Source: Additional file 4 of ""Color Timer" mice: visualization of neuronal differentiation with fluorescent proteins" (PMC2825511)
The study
The authors build transgenic mice carrying fluorescent reporters for different stages of neuronal differentiation, and test how well the colours report cell state in embryonic brain, adult brain and culture.

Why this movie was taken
It tests the two-reporter system in culture. Cerebral cortices of E14.5 nestin/KOr (line #70) - DCX-EGFP double transgenic mouse embryos were dissociated into single cells and cultured for several days with EGF and bFGF to form neurospheres (floating masses of cells), then imaged live. Kusabira-Orange (KOr, with a PEST sequence for faster turnover), driven by the nestin second intronic enhancer, is meant to mark neural stem cells; it appears to be the red channel here. EGFP (green), from a DCX BAC transgene, is meant to mark immature neurons. Overlap would look yellow. Single panel, 64 frames, scale bar 100 µm. No clock is printed; the frame interval, total duration and medium during imaging are not stated.

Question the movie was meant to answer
Where are the two reporter signals in a neurosphere, and do they change over time?

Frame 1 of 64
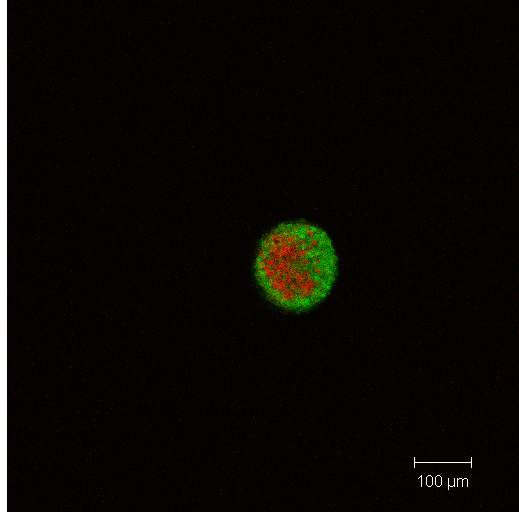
The neurosphere is a self-adhering ball of embryonic cortical cells in which stem cells and their neuronal progeny live side by side. EGF and bFGF drive its progenitors to divide, but some daughters still leave the stem state. Stem cells use the nestin enhancer, known to respond to SOX and POU factors, and so make KOr. Daughters committed to the neuronal lineage switch on doublecortin, a microtubule-binding protein of migrating young neurons, and the DCX transgene makes EGFP. The PEST tag speeds KOr degradation, so KOr should follow enhancer activity fairly closely, while EGFP probably lingers. The movie tests whether these populations stay put, move or convert.

At the start both states coexist and are largely segregated. KOr-positive cells form an off-centre inner cluster that dominates about a third of the section, while DCX-EGFP cells make a nearly continuous outer layer, thickest on one side, around a compact sphere about 150 µm across. Scattered KOr cells lie within the EGFP-rich zone, and weaker EGFP runs through the KOr cluster; this mixed signal could be cells in transition or neighbours overlapping in depth. Young neurons may have sorted outward by adhesion or migration, or differentiated there; one frame cannot say. In enteric neurospheres the dividing cells lie nearest the surface (PMC3553067), so this arrangement is worth following. No processes extend beyond the smooth surface.

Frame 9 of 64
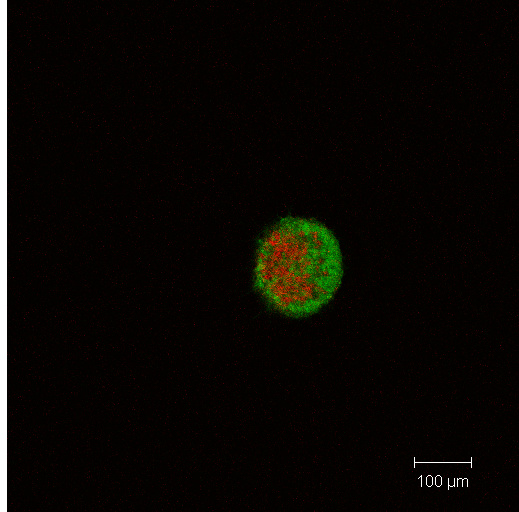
The young neurons at the surface are starting to send out processes. Hair-thin DCX-EGFP extensions, clearest from about frame 5, project from the top and from the side nearest the KOr cluster, where the once smooth edge has become ragged. Since they carry EGFP, they probably belong to DCX-expressing cells. In such cells, actin-rich tips explore while microtubules, which doublecortin stabilises, fill the shaft behind. The processes may be probing for a substrate to grip, though no cell body has left the sphere.

The sphere's outline has also widened by roughly 5–8%, mostly by frame 5. Division, early flattening onto the dish or a slightly different optical section could each explain this.

The two populations remain segregated. KOr cells now lie closer to the ragged side, under a thinner, patchy EGFP layer, and EGFP fills the opposite side. This could reflect local rearrangement or slight rotation; no cell can be followed switching from KOr to EGFP.

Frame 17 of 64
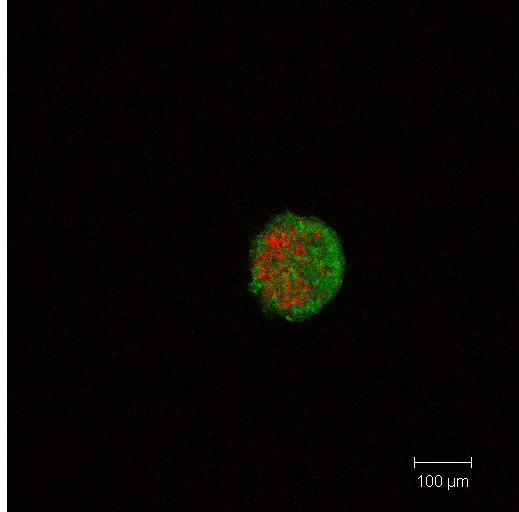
The young neurons at the surface now hold processes several cell diameters long. On the KOr-rich side, two DCX-EGFP extensions reach up to roughly 40–60 µm from cone-shaped bases. They keep their positions from frame 12 to 16, and another rises from the top over the same frames. That persistence suggests microtubule-supported neurites rather than short-lived filopodia, and the thickened bases may be cell bodies or bundled processes pulling on the edge.

These neurites appear abruptly between frames 10 and 12, as the outline narrows slightly, and the longest vanish together at frame 17, as it widens by about 4% (8% in area). The pattern of cells inside the sphere also changes abruptly at both moments. Coordinated retraction is unlikely; a changed optical plane fits better, so their first growth cannot be timed. The same caution weakens division as the explanation for the earlier widening.

KOr cells stay grouped on one side, with EGFP cells opposite and in a thin rim. An EGFP-positive clump bulges from that rim, but no cell has visibly left. Mixed signal in the interior may be depth overlap, so conversion remains unproven.

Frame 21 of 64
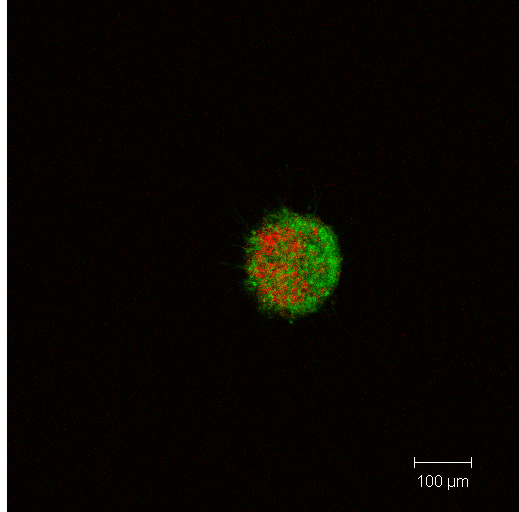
The young neurons still hold their neurites, and more of them are now visible around the sphere. DCX-EGFP processes return from frame 18 at sites where they stood before, which supports the view that they left the optical plane at frame 17 rather than retracting. The longest now reaches roughly 75 µm from the top, and a neighbour appears forked at frame 20, either a true branch or two crossing neurites. Without detectable KOr, they probably belong to neurons rather than stem cells with radial processes. They splay outward separately, as expected if growth cones explore individually. On the KOr-rich side, the tip of one reaches about 20 µm further out between frames 18 and 21; part of that is its return to the plane, but it ends roughly 10 µm beyond its position at frame 16.

The sphere stays about 170–175 µm wide even with neurites back in view, so focus alone may not explain the earlier widening; growth or flattening remains possible. The bulging EGFP clump becomes less distinct by frame 21, but no cell is seen leaving.

KOr cells remain concentrated on one side, with small KOr-positive spots scattered through the EGFP-rich region. The segregation is thus incomplete but stable, with no traceable conversion.

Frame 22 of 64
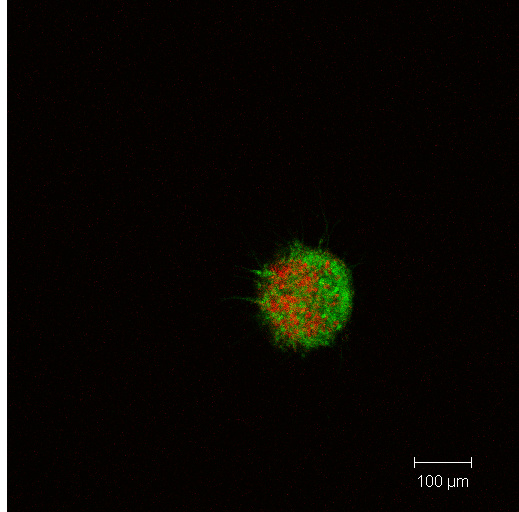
The neurosphere moves as one rigid body, and its cells do not visibly reorganise. It is displaced by roughly 60 µm in a single frame, but keeps its width and its orientation, with KOr cells on one side and EGFP cells opposite. The neurites travel with it, without trailing, bending back or stretching. Cells crawling or neurites pulling would be expected to distort them, so a stage shift or passive slide is more likely. With no fixed landmark these cannot be separated. If the sphere itself slid, its neurites are not firmly anchored.

The young neurons show their neurites more clearly: two on the KOr-rich side brighten, one with a spindle-shaped, EGFP-rich swelling about 20 µm long at its base. This is probably a neuronal cell body, or a neurite bundle, at the edge. Because a neighbouring EGFP clump fades at the same time, a focus change could have revealed it, so neither outward migration nor new growth is shown. No KOr-to-EGFP conversion can be traced.

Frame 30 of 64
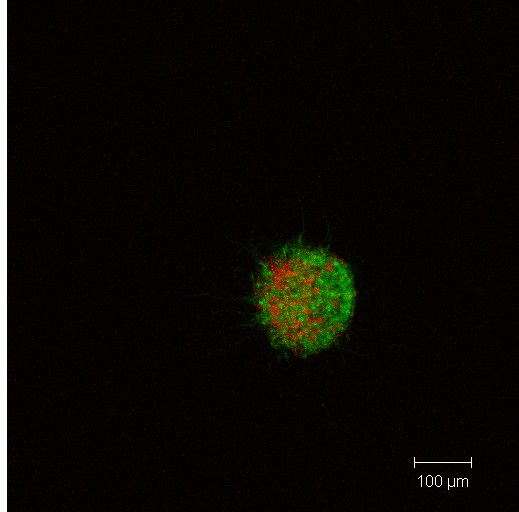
The young neurons on the KOr-rich side are extending at least one neurite steadily. The tip of a faint DCX-EGFP process there moves outward in nearly every frame, from about 60 µm beyond the edge at frame 22 to about 115 µm at frame 30, or roughly 8 µm per frame. The interior pattern changes little over these frames, so a focus change is unlikely to explain so gradual a gain; growth-cone advance with microtubule assembly behind it fits better. Fine processes now also splay from the EGFP-rich side and the lower edge.

The spindle-shaped swelling draws in to the edge by frame 25 and is indistinct by frame 30, so it gives no evidence of a neuron leaving.

The sphere has widened to roughly 180–185 µm while staying in place, consistent with division or flattening. KOr cells remain on their side, but their inner boundary is more mixed with EGFP, and the share of the section where KOr dominates falls slightly, from about a third to 29%. Cell mixing, differentiation or a slowly changing section could do this; no single cell is seen converting.

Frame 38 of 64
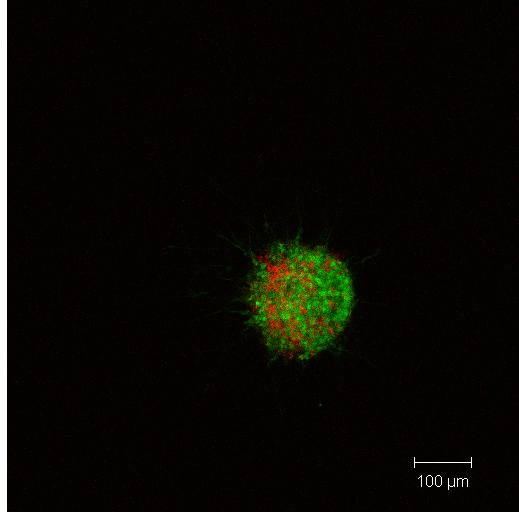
The two populations are becoming more intermixed inside the sphere. The share of the section in which KOr dominates falls steadily from about 29% to 20%, EGFP rises on the KOr-rich side, and KOr breaks into a band on its own side and scattered spots. The change is gradual and the interior pattern mostly stable from frame to frame, so a sudden shift of plane does not explain it. Progenitors differentiating, with PEST-tagged KOr degrading, would fit; so would neurons moving among them, since cells in enteric neurospheres are known to mix (PMC3553067). A slowly drifting section or bleaching of KOr could contribute. No cell is seen switching reporters, and none has left the sphere.

The young neurons are also extending neurites around most of the sphere. On the EGFP-rich side, which carried only short processes before, one at the upper shoulder is visible by frame 32 and reaches 50–60 µm by frame 36. Near the KOr-rich edge, several processes have become a divergent spray, and the farthest tips there now stand roughly 130–150 µm out. Outgrowth by newly extending neurons or later-growing sisters is plausible.

The sphere is about 4–5% wider, again consistent with division or flattening.

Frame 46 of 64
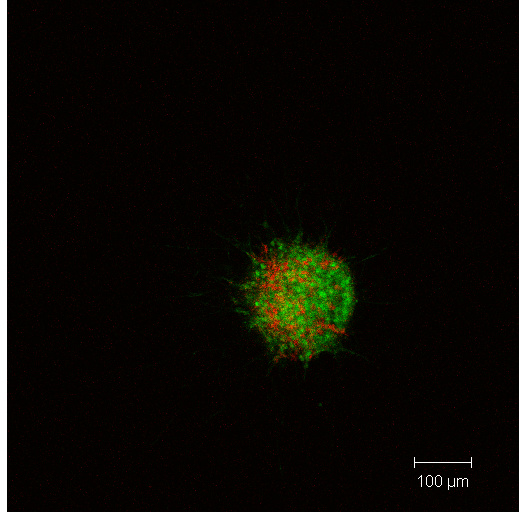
The KOr-positive cells are now changing shape, a behaviour so far clear only in the young neurons. On the EGFP-rich side, a fine KOr process pokes past the rim at frame 40, and a KOr streak appears around frame 41 and lengthens to about 50 µm by frame 46, reaching toward the rim. At the KOr-rich shoulder, a compact patch draws out from frame 42 into a narrow point beyond the edge. Progenitors may be extending radial-glia-like processes or crawling between neurons, though aligned neighbours could also form the streak. Other KOr spots look more angular, and KOr persists at a steady share of the section, so wholesale loss of the stem state is not evident.

The KOr-rich margin spreads outward by roughly 5–10 µm, with lobes carrying EGFP and some KOr reaching further, while the opposite edge barely moves. This one-sided advance favours local spreading over uniform growth. Along the lower EGFP-rich margin, the edge bows inward between two neurite bases, a shape expected where anchored cells pull on the tissue between them. A small EGFP swelling, already faint at frame 38, sits about 30 µm off the surface; it could be a neuronal cell body or a growth cone, but it does not travel. Mixed signal remains, without traceable conversion.

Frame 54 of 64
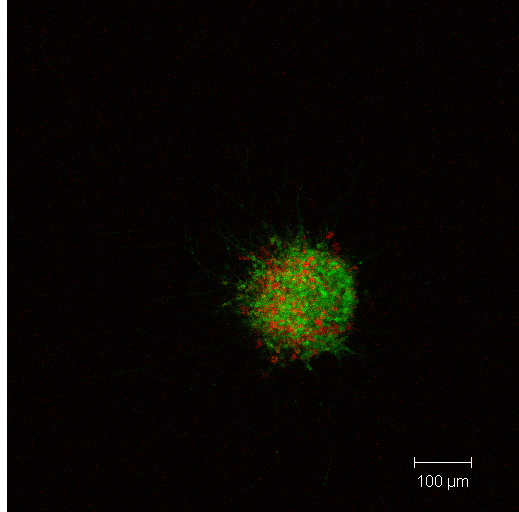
The KOr-positive cells are now beginning to leave the dense sphere. At the lower edge a KOr body rounds up at frame 48, is two bodies by frame 49, and the outer one lies about 35 µm out and 15 µm from its partner at frame 50, while the optical plane holds steady. This could be a division followed by outward movement, or two stacked cells separating. Rounded KOr bodies also sit beside the upper shoulder from frame 50, up to 20 µm out by frame 54, and one lies about 80 µm out at frame 51 alone, so its origin is unknown. Progenitors crawling along neurites or the dish would explain this, as would looser adhesion or dying cells.

The KOr streak on the EGFP-rich side breaks into rounded clumps by frames 49–50, which weakens my radial-glia-like process reading and favours aligned neighbours, or cells that have since rounded.

The young neurons' neurites now reach roughly 200–250 µm from the edge in several directions, with small DCX-EGFP varicosities or growth cones along them. Many brighten between frames 50 and 51 as the interior pattern changes too, so a shifted plane adds to real outgrowth. The inward bow of the lower margin deepens to an arch about 50 µm wide.

A small EGFP-rich body with some KOr lies at the KOr-rich margin from frame 47 to 50 and edges about 10 µm outward. Depth overlap is less likely there, so it may be a cell in transition, but no switch is followed.

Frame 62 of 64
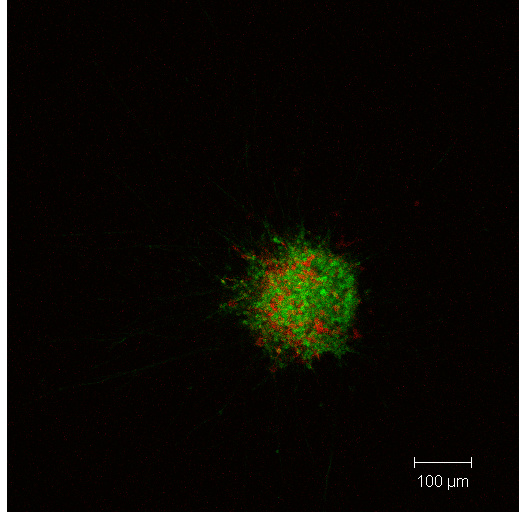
The KOr-positive cells now behave as motile cells at the margin. At the upper shoulder, the outer of the two rounded bodies moves from about 20 µm off the surface at frame 55 to roughly 45–50 µm at frames 58–59, drawn out with a tail along a DCX-EGFP neurite, while the inner one stays compact. By frame 62 only a faint, branched KOr shape remains near the surface. On the KOr-rich side, cells are drawn into outward-pointing streaks from frame 60. Progenitors pulling themselves along neurites or the dish would explain this. The changes of shape make passive shedding less likely, though not excluded, because the optical plane also jumps at frame 57. A KOr body about 160 µm out is seen only at frame 62, so its origin is unknown.

The young neurons' neurites are still growing, perhaps guiding such movement. One long process advances from about 310 µm beyond the edge at frame 57 to about 440 µm at frame 62, roughly 25 µm per frame, and another gains about 40 µm over the same frames. Such different but smooth rates fit growth cones advancing independently rather than a change of plane.

A body with both signals at the lower edge stays in place and mixed through frame 62, with KOr the stronger. It could be a cell in transition with lingering KOr, or two stacked cells.
Both populations persist, with no reporter switch.

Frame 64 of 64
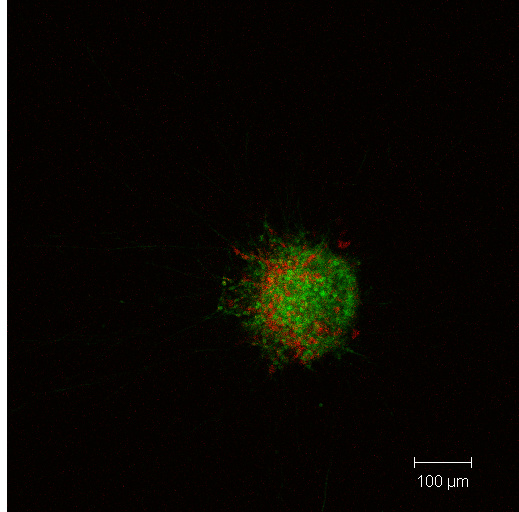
The cells at the KOr-rich margin now form a loose outer fringe, while the opposite side stays compact. Rounded DCX-EGFP bodies sit at the fringe's outer edge, one with a long process leading away, as expected of neuronal cell bodies spreading outward. A small EGFP-rich body there carries a clear KOr signal through frame 64. With so few cells around it, it may be in transition, though close neighbours remain possible. The KOr streak at the nearby shoulder persists and brightens, so these progenitors are probably truly elongated.

The faint KOr shape I described at frame 62 is compact and bright again by frame 63, so re-rounding or a focus change is likelier than departure of that inner cell. The distant KOr body and the mixed body at the lower edge also drop out by frame 63, when the interior returns to a pattern like that of frame 56, so probably with the plane.

The young neurons' longest neurite has advanced to about 480 µm from the edge, several sphere radii, and others now run out of the field.

The movie therefore ends with both states present: KOr still biased to one side and interspersed with EGFP, widespread neurites, and no cell followed from one reporter to the other.

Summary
The neurosphere holds two populations from embryonic cortex: progenitors, in which the nestin enhancer drives short-lived KOr, and young neurons, in which the DCX transgene drives EGFP. At frame 1 it is a smooth ball about 150 µm across, with an off-centre KOr cluster inside an EGFP-rich layer. DCX-EGFP processes appear by frame 5 and reach several cell diameters by frame 12. Single tips then advance smoothly, about 8 µm per frame at frames 22–30 and up to about 25 µm per frame at frames 57–64, and the longest ends about 480 µm from the edge, probably through growth-cone advance and microtubule assembly. From about frame 42 the KOr-rich margin loosens into lobes, and rounded KOr bodies move outside the edge from frames 47–50. By frame 64 a fringe of both cell types has formed there, the sphere is roughly 190–215 µm wide, and the opposite side stays compact. Division, flattening and spreading could all contribute to the widening. Abrupt changes of optical plane (frames 11, 17, 51, 57, 63) interrupt the record. Real time is unknown, so rates per hour cannot be given.

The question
The movie answers this partly. It shows location clearly: KOr dominates an off-centre inner cluster and EGFP a surrounding layer thickest opposite (frames 1, 21). The distribution also changes: the share of the section dominated by KOr falls from about 36% to 20% by frames 38–42, mostly gradually after frame 21 and largely in a steady plane, as EGFP rises among the KOr cells; it then levels off at roughly 18–26%. Total KOr in the section does not fall, so KOr is diluted and dispersed rather than lost, ending in patches, streaks and bodies outside the edge (frames 46–64), still biased to one side. Neuronal differentiation, cell mixing, KOr bleaching or a slowly drifting section could each contribute. Whether individual cells change state is not answered. Mixed signal exists, most convincingly in isolated bodies at the margin (frames 47–50, 64), but no cell was followed from KOr to EGFP. The same reporters can show it: in the paper's companion movie of cortical tissue, an arrowed KOr cell gains EGFP over the sequence.

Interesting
First, the neurosphere is polarised: KOr cells gather on one side, and that margin later spreads while the EGFP-rich side stays compact (frames 1, 46–64). Progenitor-rich regions may be less cohesive or grip the dish better, though uneven contact could do the same. I am confident of the asymmetry, not its cause. Z-stacks of many spheres, with cadherin or integrin blockade, would test it.

Second, KOr cells appear outside the edge only after neurites are extensive; one body becomes two and separates (frames 48–50), and another is drawn out along a neurite (frames 55–59). Progenitors may divide at the margin and use neurites as tracks; shedding or death remains possible. Confidence is low to moderate. Tracking nuclei with a death dye, and cutting neurites by laser, would help.

Third, small EGFP-rich bodies at the sparse margin carry KOr clearly above that of EGFP-only bodies (frames 47–50, 64). They may be neuronal-committed cells with residual KOr, or touching neighbours; in another nestin-enhancer line a stable EGFP also marks doublecortin-positive neuroblasts (PMC3080708). Confidence is moderate for the overlap, low for its meaning. Sorting double-positive cells, imaging them singly and staining for Tbr2, nestin and doublecortin would decide.

